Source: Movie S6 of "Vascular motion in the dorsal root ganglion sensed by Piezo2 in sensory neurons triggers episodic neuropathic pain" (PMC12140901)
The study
The authors use a mouse model of neuropathic pain, spared nerve injury (SNI: two of the three branches of the sciatic nerve tied and cut). They image the dorsal root ganglion (DRG), which holds the sensory neuron cell bodies, in living anaesthetised mice, and study spontaneous activity of neighbouring neurons together with the ganglion's blood vessels.

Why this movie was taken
It is an example in vivo recording from one SNI mouse. Sensory neurons express the calcium sensor GCaMP6s (Pirt-Cre x Rosa26-LSL-GCaMP6s; green, brighter when calcium rises). Blood vessels appear dark; in some experiments injected dextran was used to make them easier to see. Single panel, fluorescence microscope, 4x objective, typically 1.25 to 1.67 images per second; many file frames are duplicates. No clock or scale bar is seen in the first and last frames. The white arrow was added by the authors. It is unclear whether the vasoconstrictor phenylephrine had been given: the caption does not mention it, but the text cites this movie among phenylephrine recordings.

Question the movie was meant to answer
Do neuronal calcium signals and nearby blood vessels change during the recording, where, and with what relation in time, if any?

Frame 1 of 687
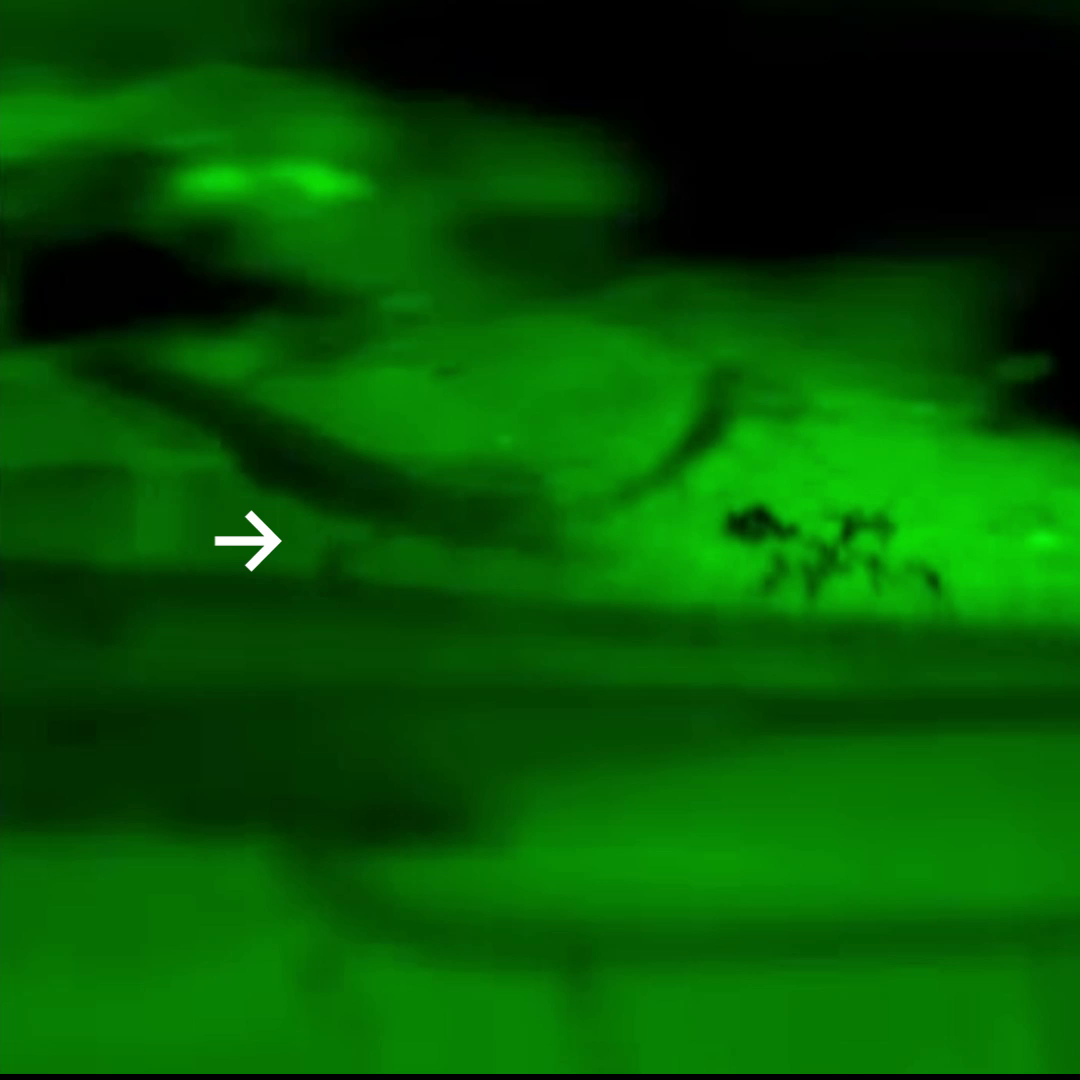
The dorsal root ganglion houses the cell bodies of sensory neurons, each wrapped by satellite glia and fed by a dense vascular bed. Somata normally relay little activity of their own; after nerve injury, as other work shows, some fire spontaneously, opening voltage-gated calcium channels that would brighten GCaMP6s within a second or so and let it fade over seconds. Vessel calibre is set by contractile mural cells, smooth muscle on arterioles and pericytes on capillaries, so constriction or dilation could alter oxygen supply or press mechanically on adjacent neurons; active neurons could conversely release vasoactive peptides. The recording asks whether these two changes coincide.

At this starting point, the vessels are open, blood-filled channels, dark because blood lacks GCaMP and haemoglobin absorbs light: a broad oblique trunk lies beside the arrow, a thinner curved branch farther along, and long vessels run alongside. GCaMP6s gives a diffuse baseline glow, strongest beyond the curved branch, with few somata resolved. Two elongated bright patches and a small spot near the tissue edge could be active cells or simply steady fluorescence; one frame cannot tell. The branched black clusters are probably pigmented melanocytes in the covering membrane, rather than vessels.

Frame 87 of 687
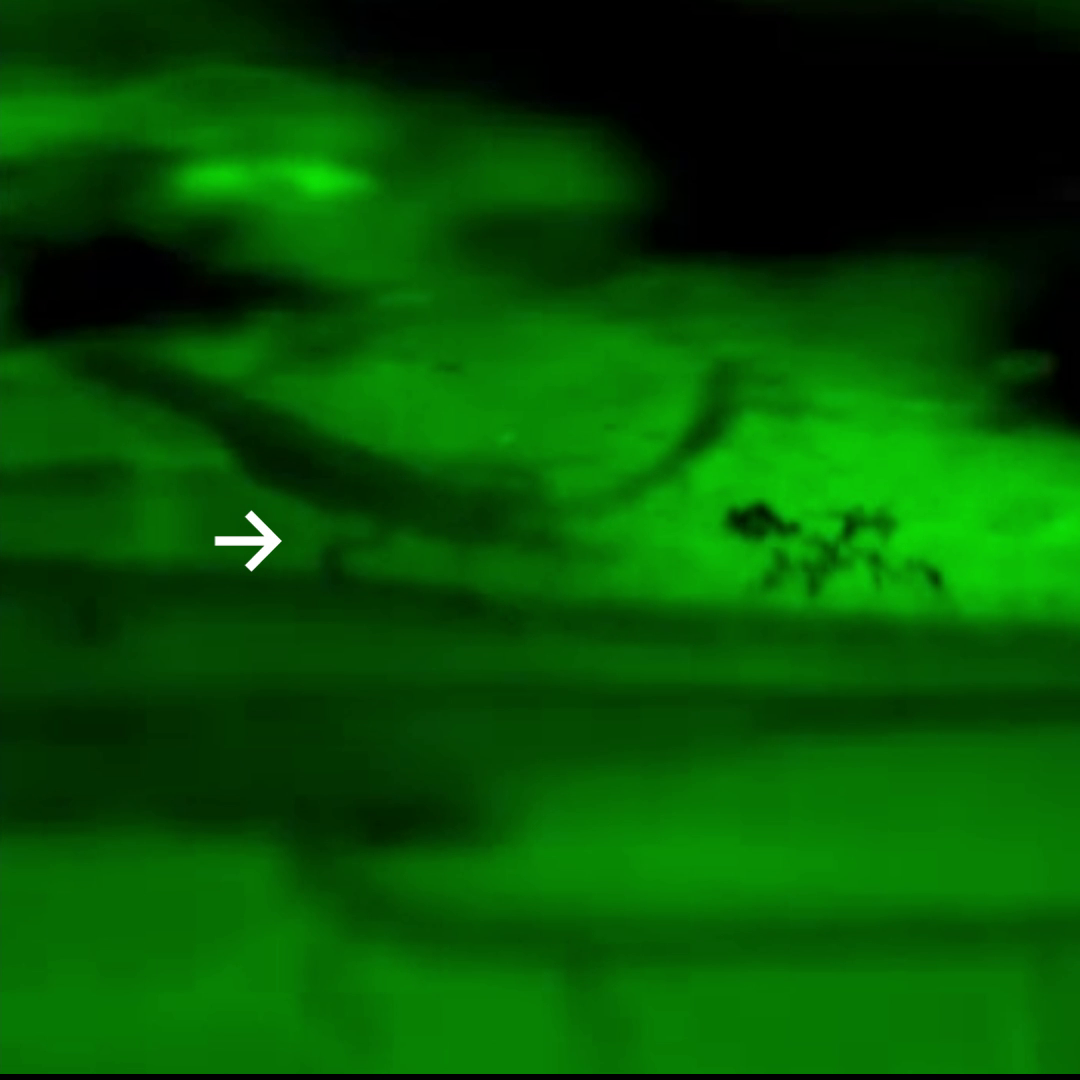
Blood seems to fill, or be displaced into view in, the long vessel that runs below the hooked branch, while the sensory neurons are still quiet. Its dark upper margin at first ends bluntly a short way beyond the branch's foot; from about frame 63 the dark stretch lengthens toward the junction of trunk and curved branch, and by 87 it reaches roughly two soma diameters farther. Relaxing mural cells or a rise in inflow pressure could advance a blood column in this way, but slight movement of the vessel is a real alternative, because the tissue creeps slowly throughout. The hooked branch, just ahead of the arrow and probably what it marks, looks darker than at the start, yet it is as faint at 61, when fine detail softens across the field, as at frame 1, so filling of the branch itself is not established. The trunk and curved branch keep their calibre.

No clear neuronal calcium transient accompanies this. The two elongated patches stay bright, which favours steady fluorescence over brief firing. A small spot beyond the melanocytes is gone by about frame 40, perhaps calcium being cleared from one cell, but it is far from these vessels, so nothing yet links the changes.

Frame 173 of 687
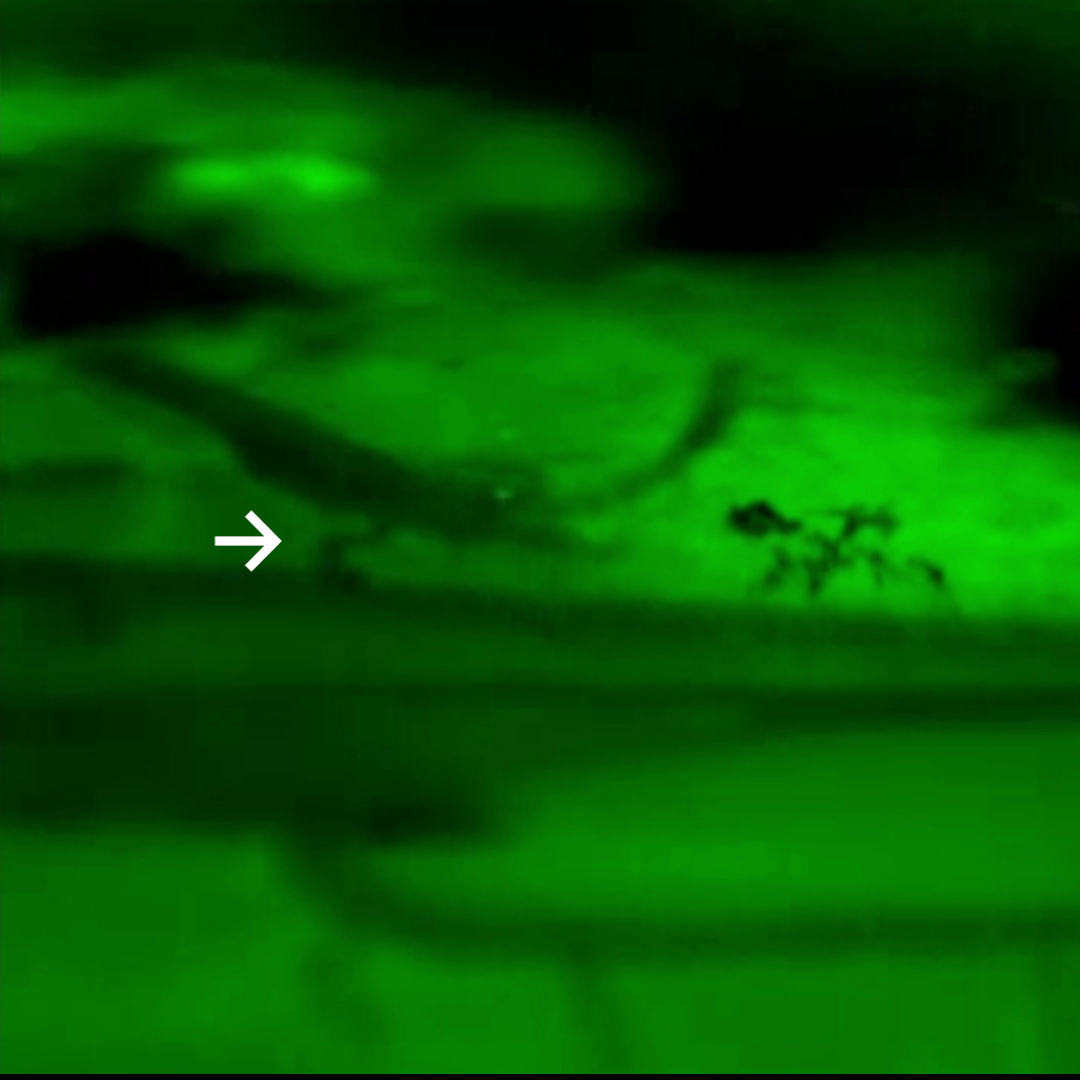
Two neighbouring sensory neurons now fire spontaneously where the trunk meets the curved branch, the first clear calcium transients of the recording. The first soma is silent through about frame 121 and bright by 131; a second, about two soma diameters away toward the long vessel, joins from about 133 and peaks near 147. Both then fade, the first to half by about 155 and the second soon after, leaving only a faint residue in the second at 173. Each probably fired a burst that loaded calcium, then pumped it out. Their staggered onset could reflect cross-excitation through satellite glia, known from other ganglion work, a shared local trigger, or chance. A tiny spot on the trunk also brightens from about 145, after both cells, and is still bright at 173, so it behaves like a small active cell or process that holds its calcium longer.

The vessels change before this firing. The dark stretch of the long vessel keeps extending toward the junction until about frame 101, and the hooked branch's foot becomes darker and broader by about 125, in softened as well as sharp frames, so blood filling or vessel displacement is likelier than lost detail. These places lie four or more soma diameters from the first cell, and the trunk keeps its calibre. Precedence is visible once here; cause is not.

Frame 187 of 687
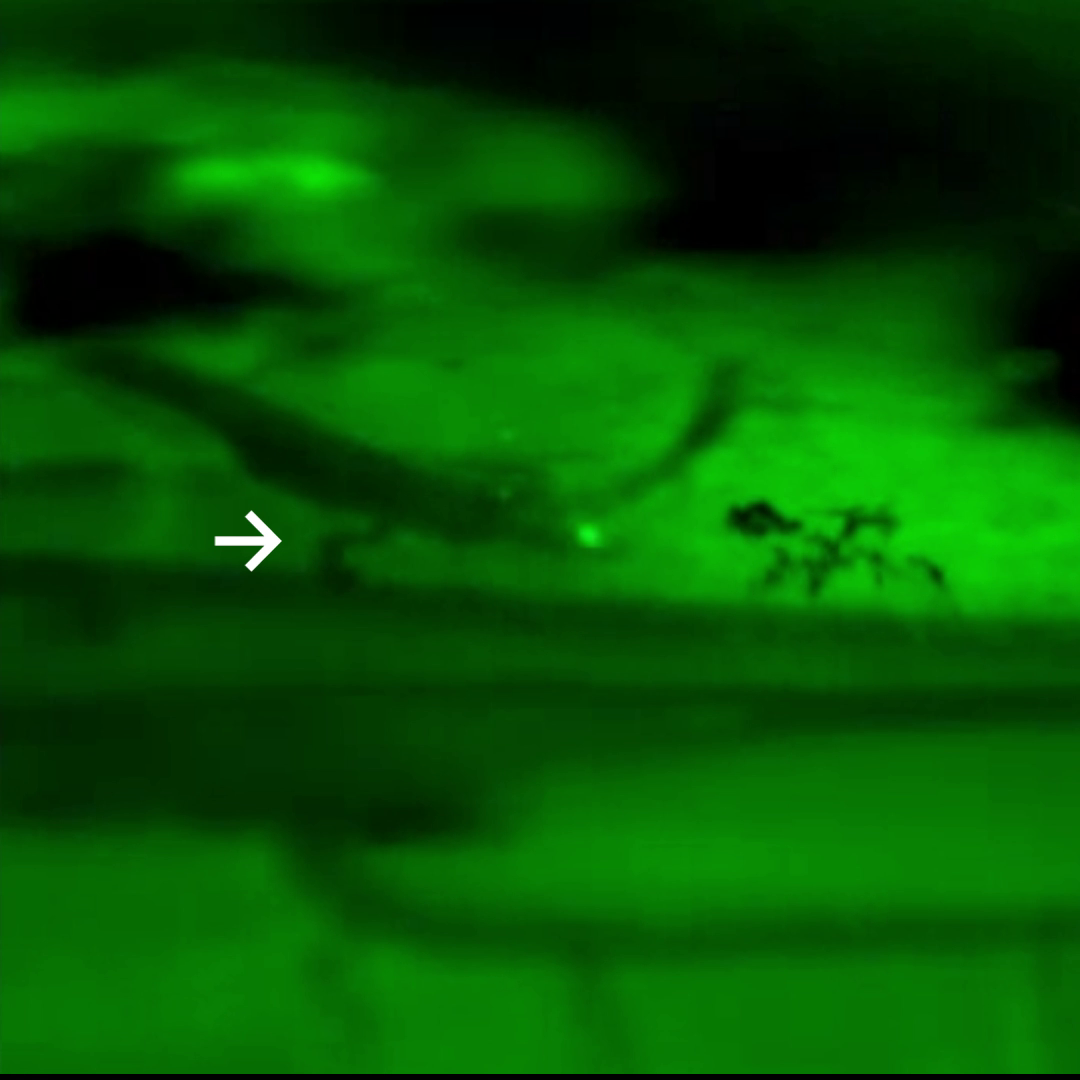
The second of the two earlier sensory neurons fires again, this time without its partner. It lies at the same place, just beyond the junction of the trunk and the curved branch toward the long vessel; it starts rising at about frame 183, is clear by 185 and is a compact bright soma at 187. Such a rise fits calcium entering through voltage-gated channels during a fresh burst faster than pumps can remove it. Its calcium had fallen to a small fraction of the earlier peak before it reloaded, pointing to repeated bursts rather than one prolonged leak. In other injured ganglia, unstable membrane potential drives such bursting. Firing while the first cell stays dark also shows that a visible burst in that partner is not needed every time, though an unseen cell could still have driven it.

The hooked branch remains dark and filled, and neither it nor the trunk clearly changes calibre around this onset. This burst therefore has no visible new vascular step as its trigger, although a sustained effect of the earlier vascular change remains possible.

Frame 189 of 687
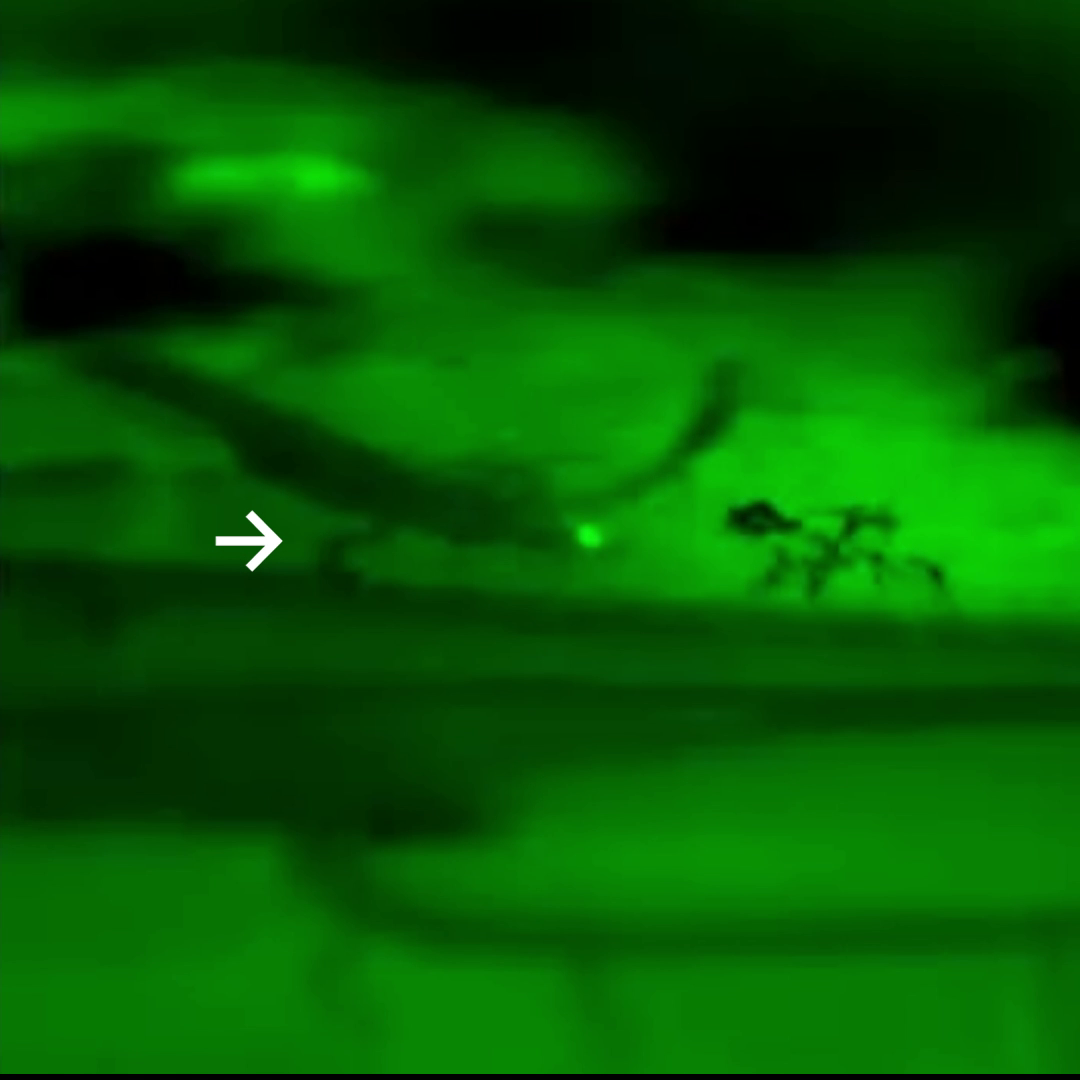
The neuron just beyond the junction of the trunk and the curved branch is still loading calcium: its soma is brighter than a moment ago, even though the whole image is slightly softer. Calcium entry therefore still exceeds pumping, or GCaMP6s, which responds slowly, is still catching up with a burst that has just occurred. Because many file frames are duplicates, the interval may hold only one or two new images. The first cell of the earlier pair remains silent, so the burst has not visibly spread to it.

The hooked branch stays filled, and the trunk and long vessels keep their calibre, so no vascular response accompanies this rise. A slower response, through released peptides for example, would not be expected to show yet. The tiny spot on the trunk is no longer distinct. It had already been fading for several frames before the image softened, so calcium was probably being cleared there, with the lost detail adding to the effect.

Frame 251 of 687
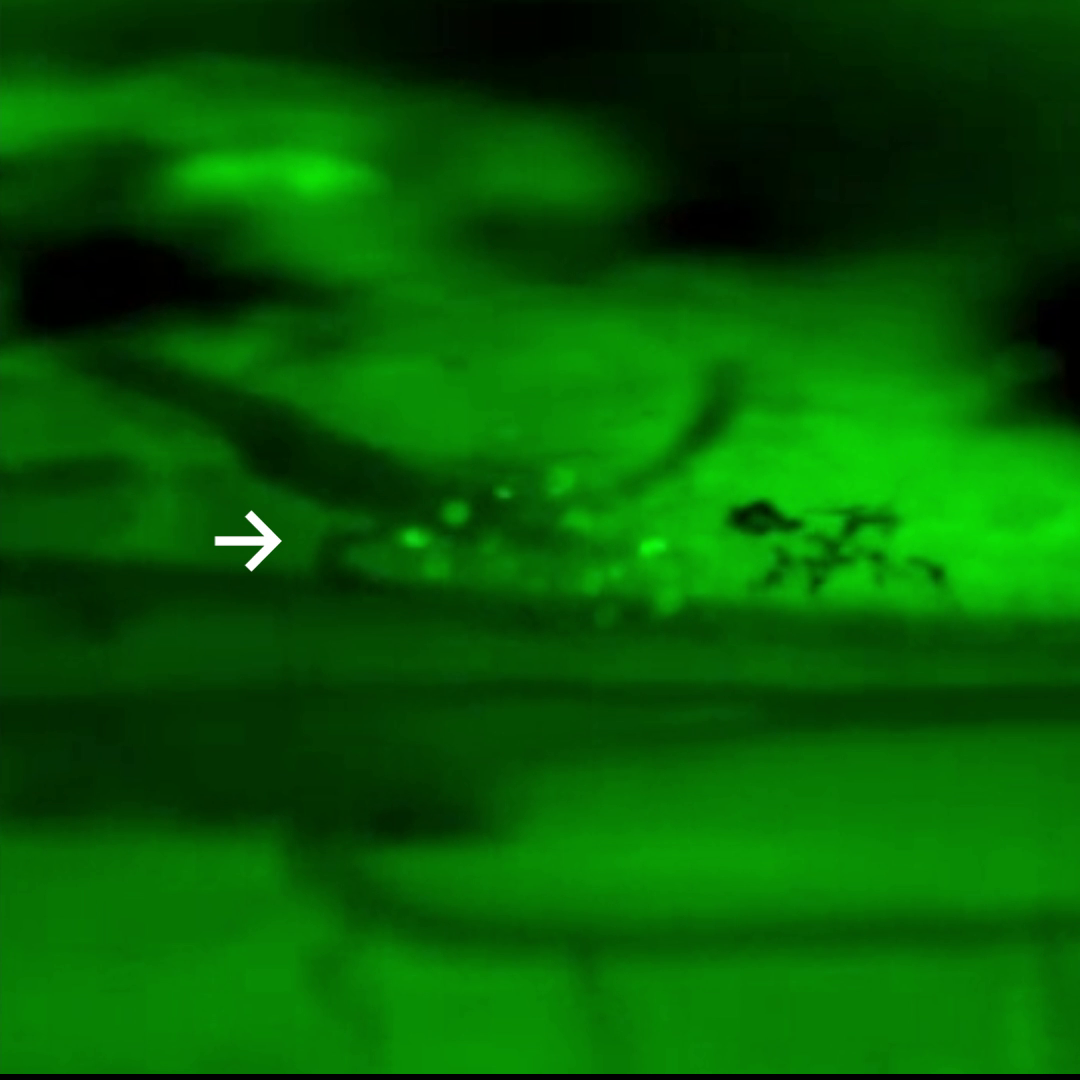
The injured ganglion now recruits a whole cluster of sensory neurons, about fifteen somata one after another within roughly forty frames. The cell beyond the junction peaks near frame 191 and an adjoining soma rises by 195. Cells nearer the long vessel follow at about 197 to 201, those toward the melanocytes and along the trunk at 203 to 213, and the cell nearest the hooked branch last, at about 235. By 251 the starting cell has faded while that late cell is still bright. Farther cells tend to start later, so the activity broadly spreads, but not as a clean wave: the very first cell of the recording, close to the start site, reloads only at about 219.

Such stepwise spread suggests a local signal, probably potassium or ATP from active cells, or coupling through satellite glia. ATP signalling between these cells does excite ganglion neurons in other mice (PMC9330736). A moving change in blood supply or pressure could also recruit cells in sequence.

The hooked branch stays filled, and the firing moves toward it, not out from it. The trunk's near-junction end looks paler and broken up, but glowing somata there could mask it, so narrowing is unproven. The tiny trunk spot brightens again with the cluster, from about 203, supporting a small active cell or process.

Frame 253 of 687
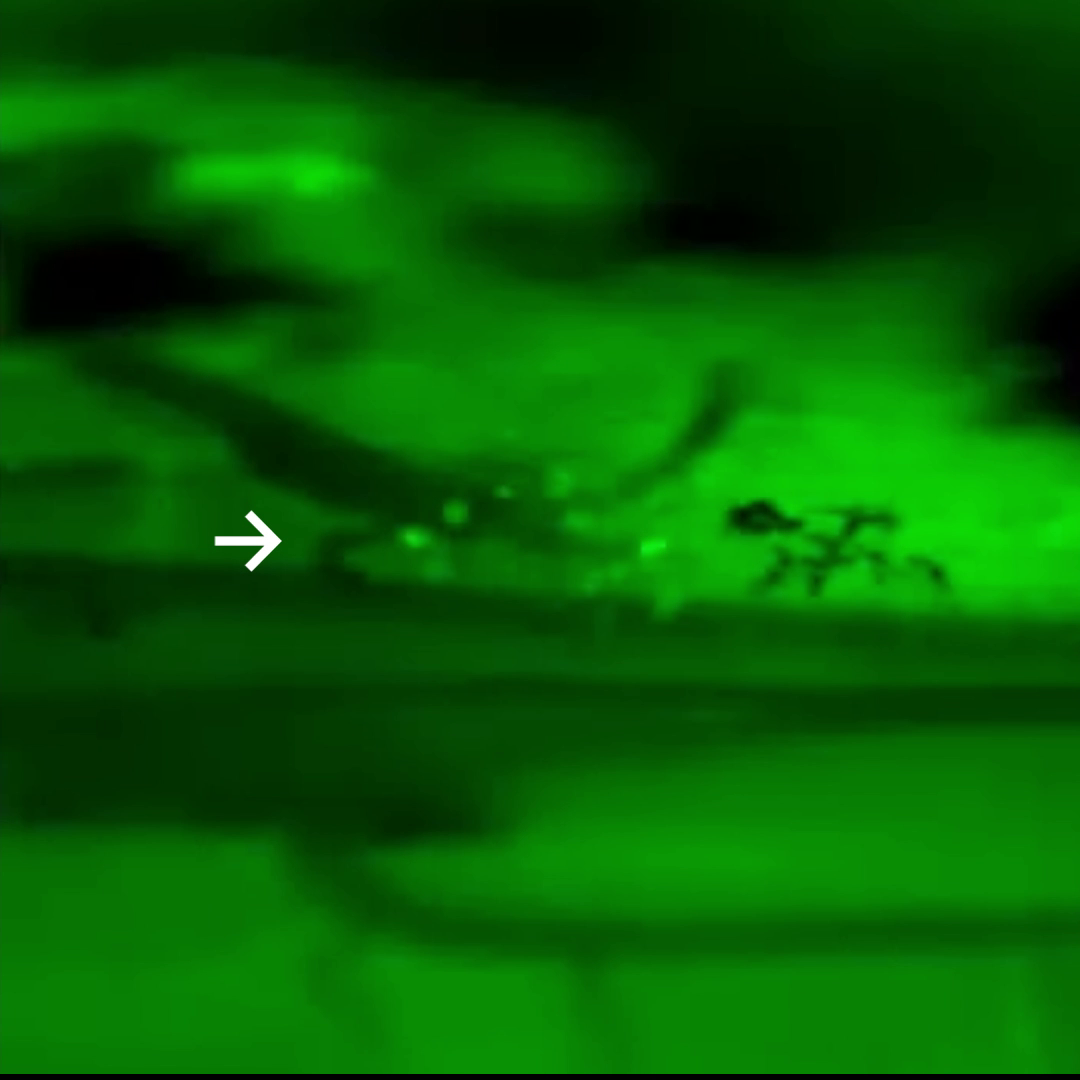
The recruited sensory neurons keep their calcium high over this short step, and no new cell clearly joins. The soma near the hooked branch, its neighbour along the trunk and the bright cell toward the melanocytes all still glow, so both ends of the cluster are loaded at once. That tempers my earlier picture of travelling activity: recruitment was staggered, but this is not a narrow wave that leaves only silent cells behind. Individual neurons probably differ in how long they keep firing or how fast they pump calcium out.

Several dimmer somata between them and along the long vessel look fainter. Their calcium may be falling, but the image softens here and blurs weak spots most, so I would not call this the end of their bursts.

The hooked branch stays filled and the trunk keeps its calibre, so sustained firing has no visible vascular counterpart over this brief interval.

